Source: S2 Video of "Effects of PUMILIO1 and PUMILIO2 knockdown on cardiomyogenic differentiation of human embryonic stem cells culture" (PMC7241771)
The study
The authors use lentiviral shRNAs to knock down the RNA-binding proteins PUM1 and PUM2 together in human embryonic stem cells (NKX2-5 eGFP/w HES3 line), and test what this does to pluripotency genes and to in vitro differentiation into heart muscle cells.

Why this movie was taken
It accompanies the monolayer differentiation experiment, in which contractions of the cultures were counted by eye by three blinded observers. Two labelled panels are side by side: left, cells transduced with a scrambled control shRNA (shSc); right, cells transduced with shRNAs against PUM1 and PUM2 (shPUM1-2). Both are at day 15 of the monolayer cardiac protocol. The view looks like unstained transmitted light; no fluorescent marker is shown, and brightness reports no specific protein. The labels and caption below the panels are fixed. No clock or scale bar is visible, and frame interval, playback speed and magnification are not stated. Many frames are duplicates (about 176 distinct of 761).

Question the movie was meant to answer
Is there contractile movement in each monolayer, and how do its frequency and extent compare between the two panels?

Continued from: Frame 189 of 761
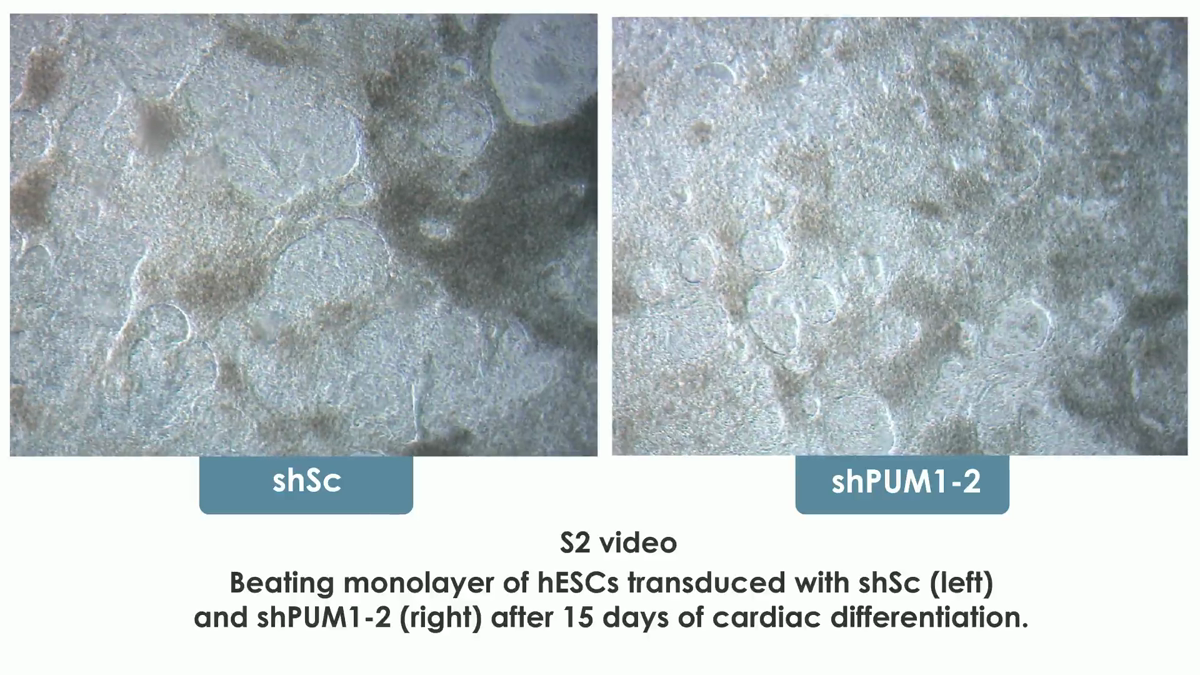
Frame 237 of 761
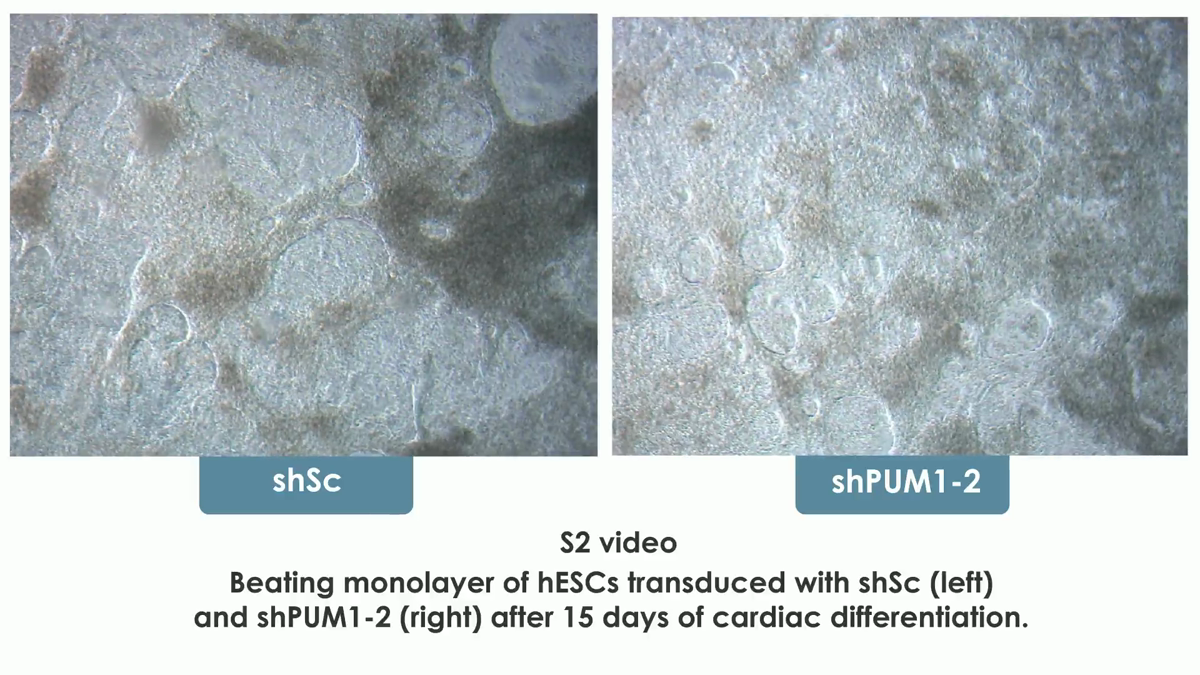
The control rests throughout this interval. A trace of strain left from the last beat fades within the first ten frames or so, and after that the ring, the mass's gap and the ridge hold their positions. This is a long diastole in which calcium is presumably low and the leading cells are drifting back toward threshold. The pause already exceeds the quiet phases before the second and third beats, so the control's pacemaker is somewhat irregular.

The knockdown keeps beating through that pause. It finishes its sixth contraction, makes a complete seventh between about frames 201 and 227, rests for a few frames, and starts an eighth near 235. At frame 237 the tissue at its leading edge is pulled toward that edge while the thickening near the rounded structures has only begun to move. Its contraction is therefore clearest here, when the control offers nothing that could be confused with it, and it is independent of any shared imaging change.

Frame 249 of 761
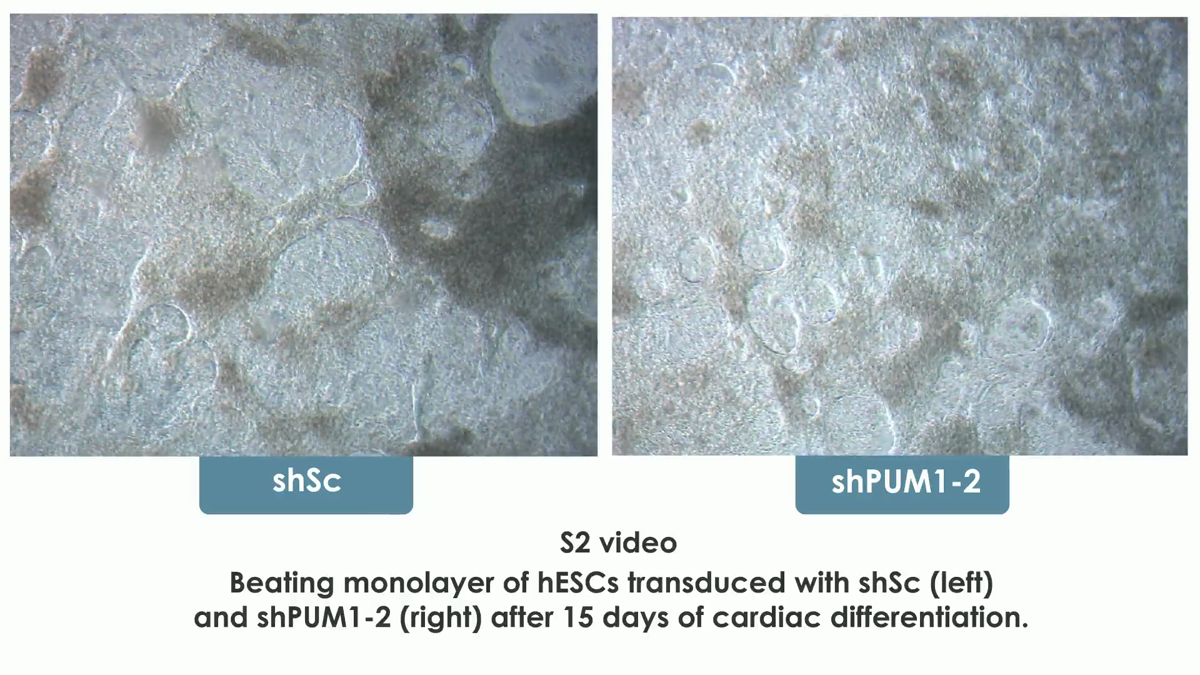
The control begins its fourth contraction after its longest pause so far. The mass is still at rest until about frame 243; it then shortens, draws its clear gap inward and stretches the ring toward itself by about 4% of its width by frame 249. The ridge's far end is only starting to follow. The delay of about 78 frames since the previous onset, against 60 to 62 before, implies that the leading cells took longer to reach threshold this time. The pull itself is not visibly altered by the longer rest.

The knockdown's eighth contraction runs most of its course. The pull at the leading edge peaks and reverses, the thickening near the rounded structures peaks near frame 245 and eases, and by frame 249 the first region has swung past its resting place. The same sequence of regions has recurred with every beat, which fits a stable conduction path through coupled cardiomyocytes.

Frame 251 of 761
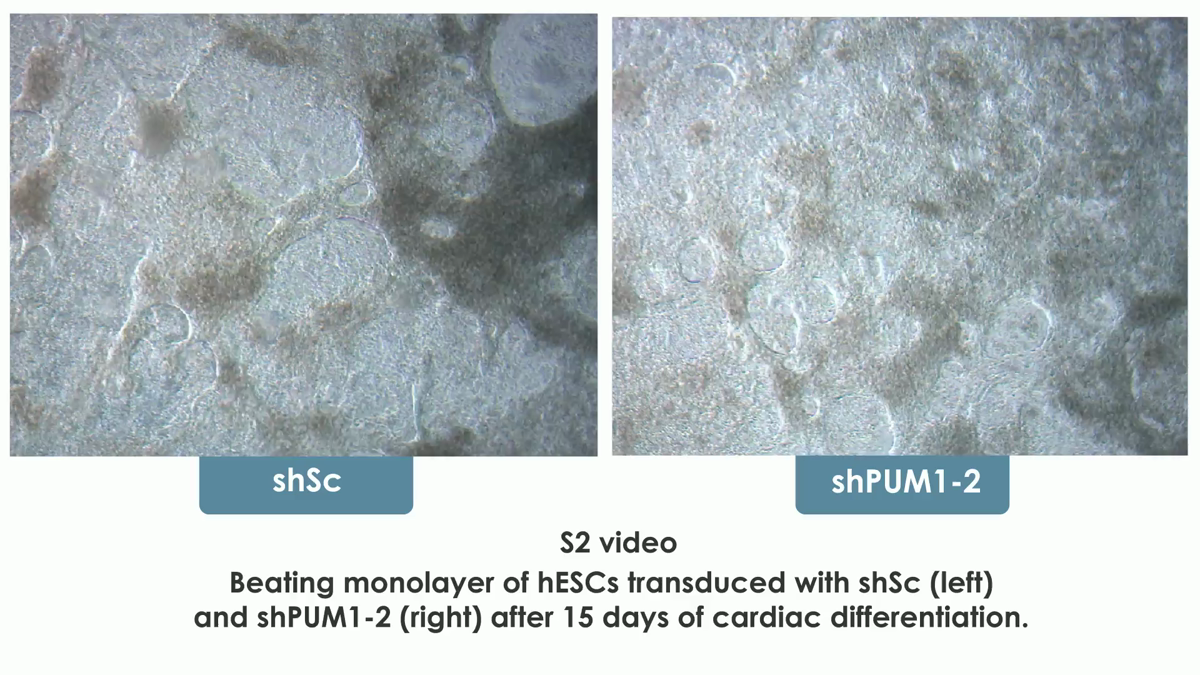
The control's fourth contraction spreads to its second site. In these two frames the ring is pulled a little further toward the dense mass, reaching a stretch of about 5-6% of its width, and the dark clump at the ridge's far end makes most of its movement toward the ridge. The phase is shortening, not release: the ring lengthens as it flattens because force from the mass and the ridge end pulls on it from both sides. The ridge end again lags the mass, as in every earlier beat, which supports electrical coupling along the ridge.

The knockdown hardly changes over so short a time. Tissue near its leading edge is held at the far point of its return swing, and the thickening near the rounded structures is almost back at rest, so its eighth beat is in a late phase. The whole image, caption included, sharpens here, so edge crispness in either culture says nothing about contraction; only displacement does.

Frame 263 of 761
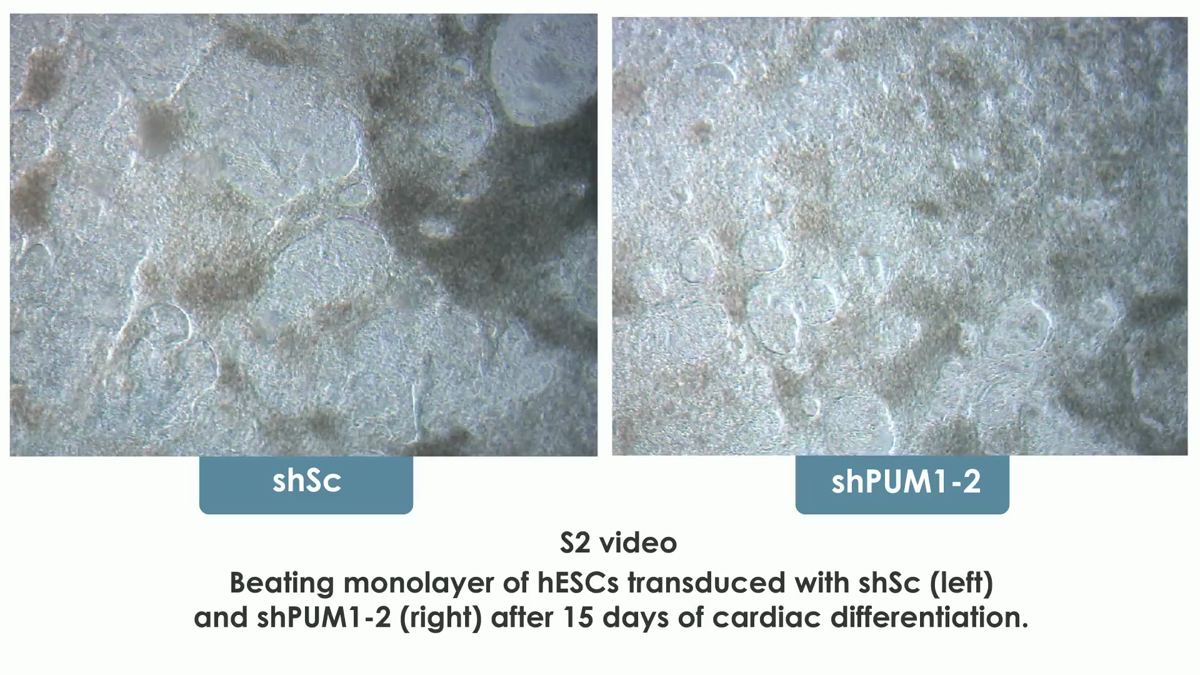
The control passes from peak contraction into relaxation. Pull is held until about frame 259; the mass's gap then swings outward past its resting place while the dark clump at the ridge's far end stays drawn in. At frame 263 the ring keeps roughly two thirds of its stretch, so the beat is only partly released. That staggered release, mass first and ridge end later, follows the order of contraction. Calcium has probably fallen far enough in the mass for myosin to detach, while the later-activated ridge end still bears tension and now pulls the ring from its other side.

The knockdown completes its eighth beat. Tissue near the leading edge drops from the far point of its return swing back to rest, and by frame 263 the whole field is nearly still. Its cells are probably in their short diastole while the control is still in late systole, another sign that each dish runs on its own rhythm.

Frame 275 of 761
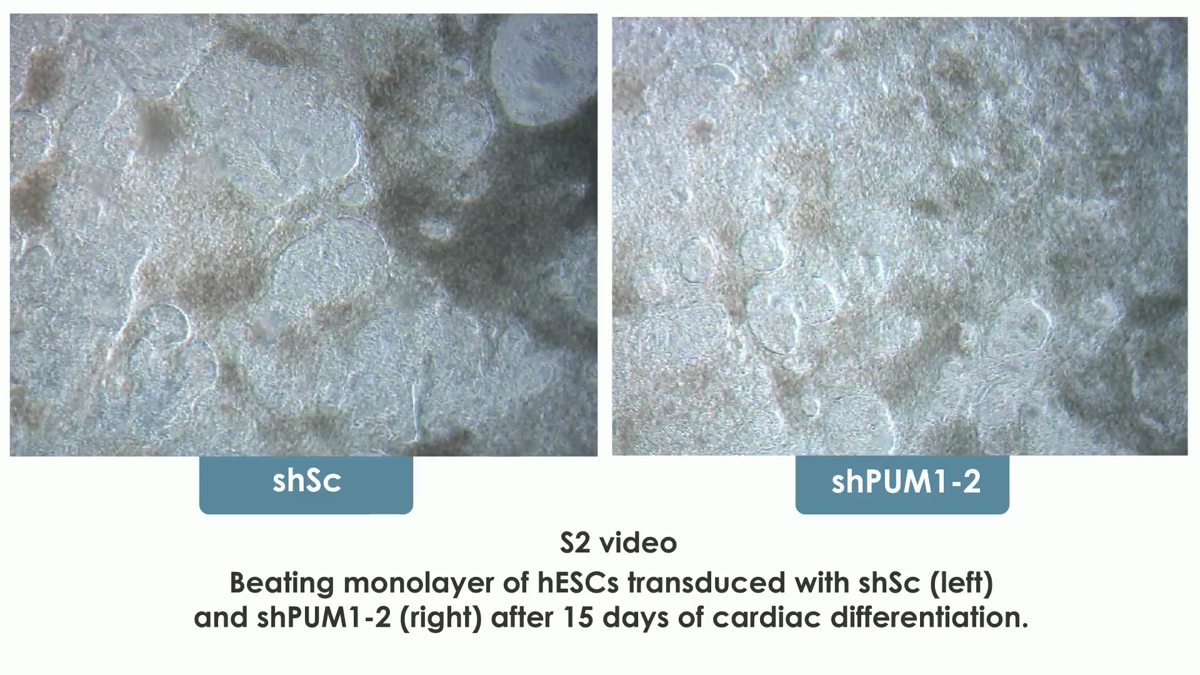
The control finishes relaxing and returns to rest. Most of the remaining stretch in the ring is lost within the first two frames, and the dark clump at the ridge's far end springs back with it; by frame 275 the ring, mass and ridge are essentially at their resting positions. The last stage is fast because the ridge end, the final site still pulling, lets go. With calcium presumably low at both sites, elastic matrix and neighbouring cells now set the ring's shape.

The knockdown, after a brief rest, begins its ninth contraction near frame 271. Tissue along the leading edge is drawn sharply toward it, and by frame 275 that pull has passed its maximum and is starting to reverse, while the thickening near the rounded structures has barely moved. The next group of cells along the path is therefore probably just beginning to develop tension. The regular spacing of its onsets contrasts with the variable pauses in the control.

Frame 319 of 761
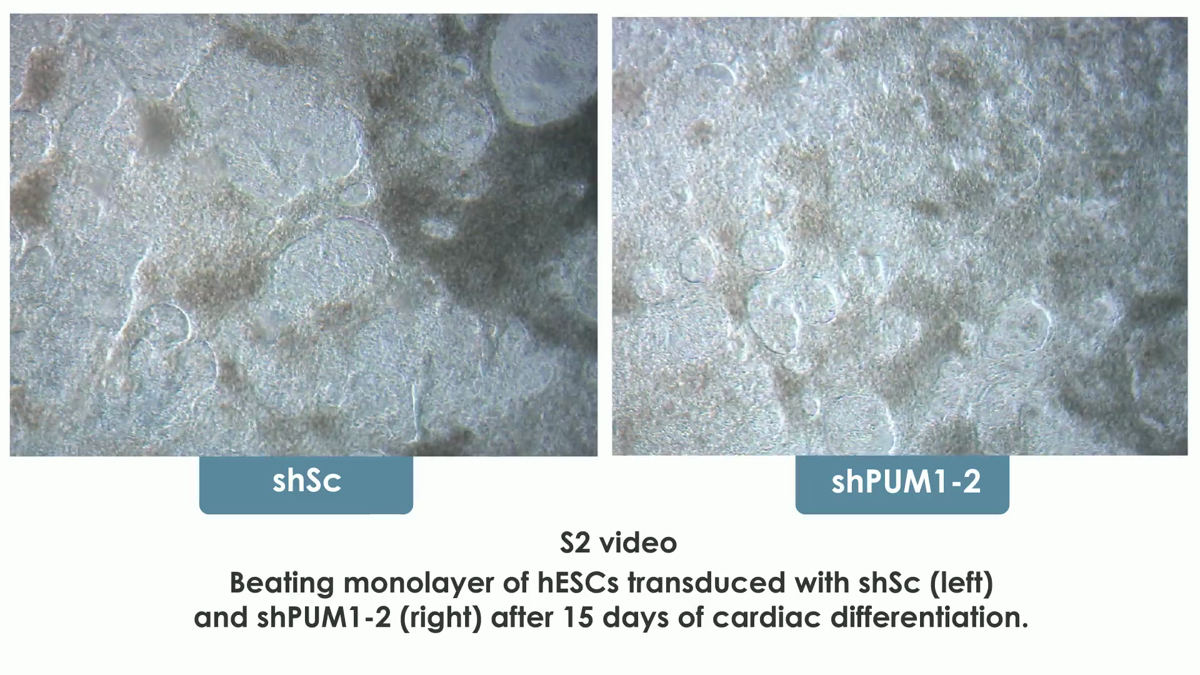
The control rests for most of this interval and then begins its fifth contraction. The ring and the mass's gap stay in place until about frame 311. The gap then shifts inside the mass and its path bends as neighbouring parts of the mass shorten, and by frame 319 the ring is stretched toward the mass by about 5% of its width, with the ridge's far end joining. The distortion of the gap is thus real strain in contracting tissue. The onset comes about 68 frames after the fourth, within the range of earlier intervals. Calcium release in the leading cells has presumably just spread through the coupled patch.

The knockdown completes its ninth beat and makes most of a tenth, which starts near frame 303. By frame 319 the wave has passed the thickening near the rounded structures, and tissue close to the leading edge is at the far point of its return swing. The two cultures are in opposite phases: one shortening, the other letting go.

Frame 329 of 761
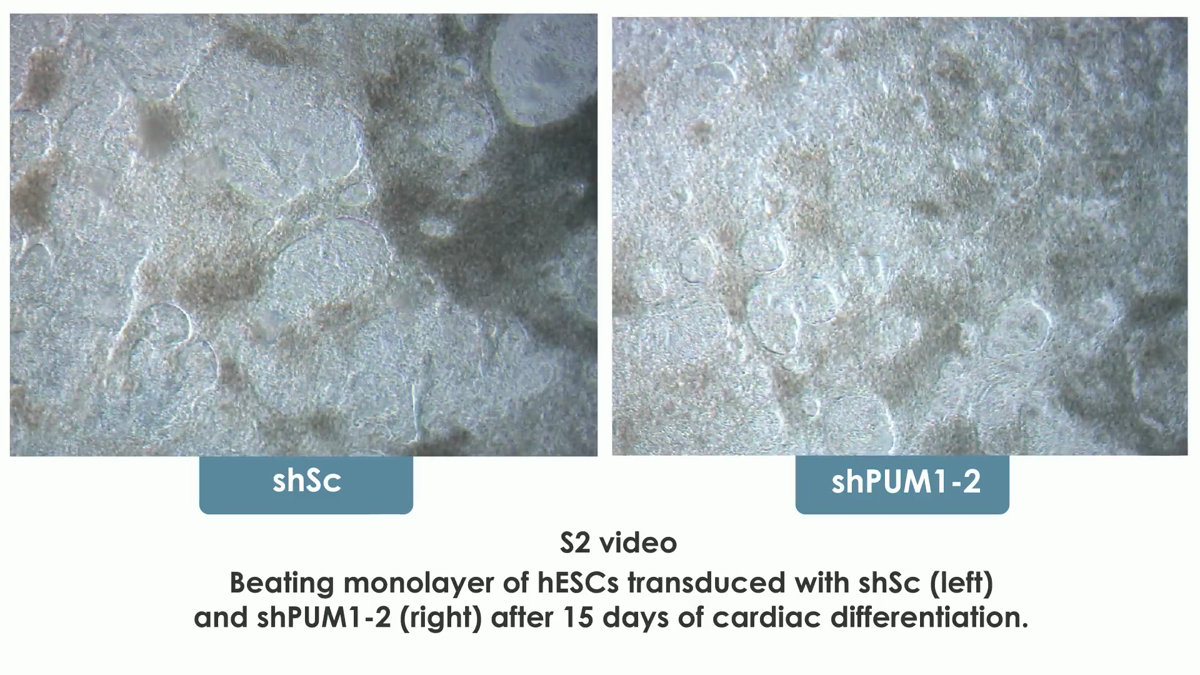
The control holds the peak of its fifth contraction. The ring remains stretched toward the mass by 5-6% of its width, the dark clump at the ridge's far end is drawn fully in, and the mass's gap moves deeper into the mass, its largest excursion so far. Its path differs from the ring's because the gap lies within the shortening tissue, whereas the ring lies on the bridge between two contractile sites. Myosin is presumably still cycling under raised calcium at both sites. No release has begun at the ring by frame 329, so this is sustained systole rather than an unclear phase.

The knockdown finishes its tenth beat in the same interval. Tissue near the leading edge returns from its backward swing, the thickening near the rounded structures settles, and by frame 329 the field is at rest. Its pause is short compared with the control's, so even at rest its cells are probably already close to their next threshold.

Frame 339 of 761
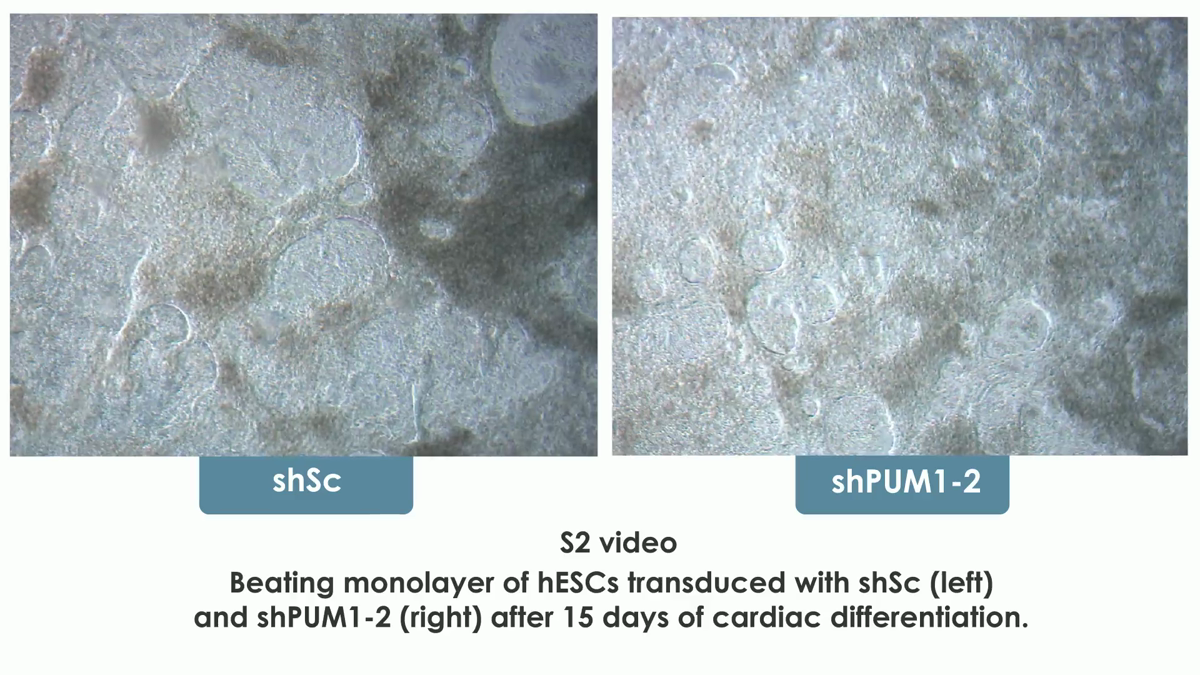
The control releases its fifth contraction quickly. Between about frames 329 and 331 the ring loses most of its stretch and the mass's gap moves outward, while the dark clump at the ridge's far end gives up its tension slightly later. By frame 339 the ring is nearly at its resting shape and only a trace of strain is left. As in earlier beats, the mass leads and the ridge end trails. Clearance of calcium lets myosin detach, and the elastic bridge between the two sites probably supplies the recoil that reopens the ring.

The knockdown starts its eleventh contraction as the control lets go. Near frame 333 tissue along the leading edge begins to shorten, and by frame 339 it is pulled fully toward that edge, with the thickening near the rounded structures still close to rest. The amplitude of this first pull is as large as in earlier beats, so nothing suggests that its contraction is fading.

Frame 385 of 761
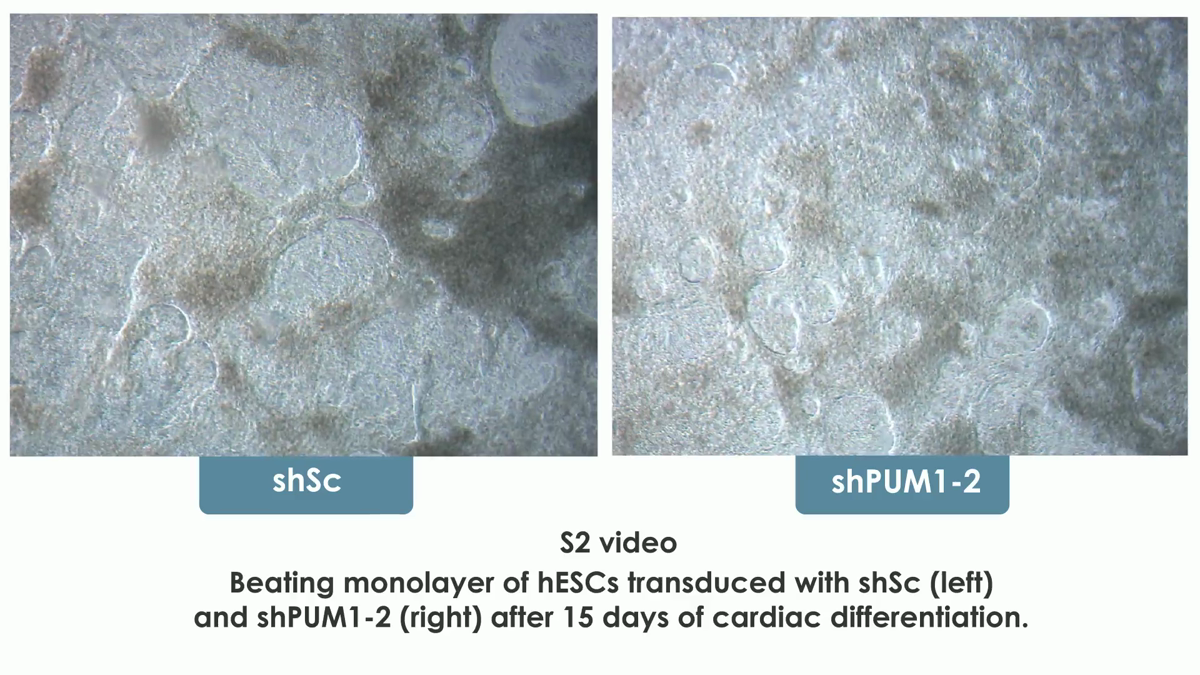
The control rests until about frame 377 and then begins its sixth contraction, about 66 frames after the fifth began. The mass's gap shifts first; by frame 385 the ring is drawn toward the mass and stretched by about 4% of its width, while the dark clump at the ridge's far end has not moved. This is therefore early systole, caught before excitation has visibly engaged the second site. The same leading site has now started every beat.

The knockdown completes its eleventh beat, rests from about frame 361 to 367, and makes most of a twelfth. The wave again runs from its leading edge toward the rounded structures, and by frame 385 tissue near that edge is at the far point of its return swing. Over the filmed sequence it has started 12 contractions against the control's 6. If both recordings play at the same speed, its cells reach threshold about twice as often, though one field of each cannot show that losing PUM1 and PUM2 is the cause.

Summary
After 15 days, human embryonic stem cells have formed dense, uneven tissue in both cultures, and both beat. The control starts six contractions, first moving near frames 45, 105, 167, 245, 313 and 379; the first five relax fully and the sixth is cut off. Each starts in the dense mass, which stretches the adjoining ring by about 5-6% of its width at the peak, and then engages a second site at the ridge's far end some 4-6 frames later. The mass also releases first, and the tissue between beats is still. The knockdown starts twelve contractions, about every 33 frames. Each begins along the edge of the field opposite the rounded structures and passes toward them over roughly 8-12 frames, so tissue near that edge is pulled one way and then swings back. The rounded structures, the control's fold and its large thin area move little. In both cultures the cycle fits pacemaking depolarisation, calcium release, myosin shortening and elastic recoil, though only motion is recorded. The panels end at frame 385; the rest is blank.

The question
Both monolayers contract. Control onsets are 60-78 frames apart (mean 67); the knockdown's are about 30-36 apart (mean 33) and more regular. If the two clips play at the same speed, the knockdown beats about twice as often. Absolute rates cannot be given because the recording rate is unknown. The largest local displacements are similar, near half a percent of the field's width. About 70% of the knockdown field moves measurably at some time in a beat, against about 55% of the control. Each control contraction lasts about 15 frames at half height and the knockdown's travelling one about 20, so the control spends most of its time at rest. These are one field per condition, and magnification and tissue stiffness may differ; the comparison does not establish an effect of losing PUM1 and PUM2, or that either culture generates more force.

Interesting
First, the control's mass and ridge end shorten in a fixed order in all five complete beats, stretching the bridge between them. One pacemaker exciting both sites by conduction along the ridge would explain this; mechanical triggering or separate pacemakers are less likely but possible. Confidence is high for the order, moderate for coupling. Voltage or calcium imaging before and after cutting the ridge would test it.

Second, contraction in the knockdown crosses the field as a wave, probably from a leading site at or beyond one edge. In other stem-cell-derived cardiomyocyte sheets, excitation spread in one direction but contraction did not always begin in the same order (PMC7511828), so the motion path may not be the conduction path. Confidence is high for the movement, low for the pacemaker's position. Optical mapping together with motion tracking would settle it.

Third, the knockdown beats faster and has smaller, scattered thickenings and rounded structures instead of one large mass. PUM loss might alter lineage choice, pacemaker currents or cell arrangement; in an epithelial-like cell line, losing both PUMs altered adhesion and made cells clump (PMC9944931). Culture density and field choice could also explain it. Confidence in a knockdown effect is low. Blinded whole-well rates across replicates, with cardiac troponin T staining, the NKX2-5 reporter and rescue by shRNA-resistant PUM1 and PUM2, would test it.

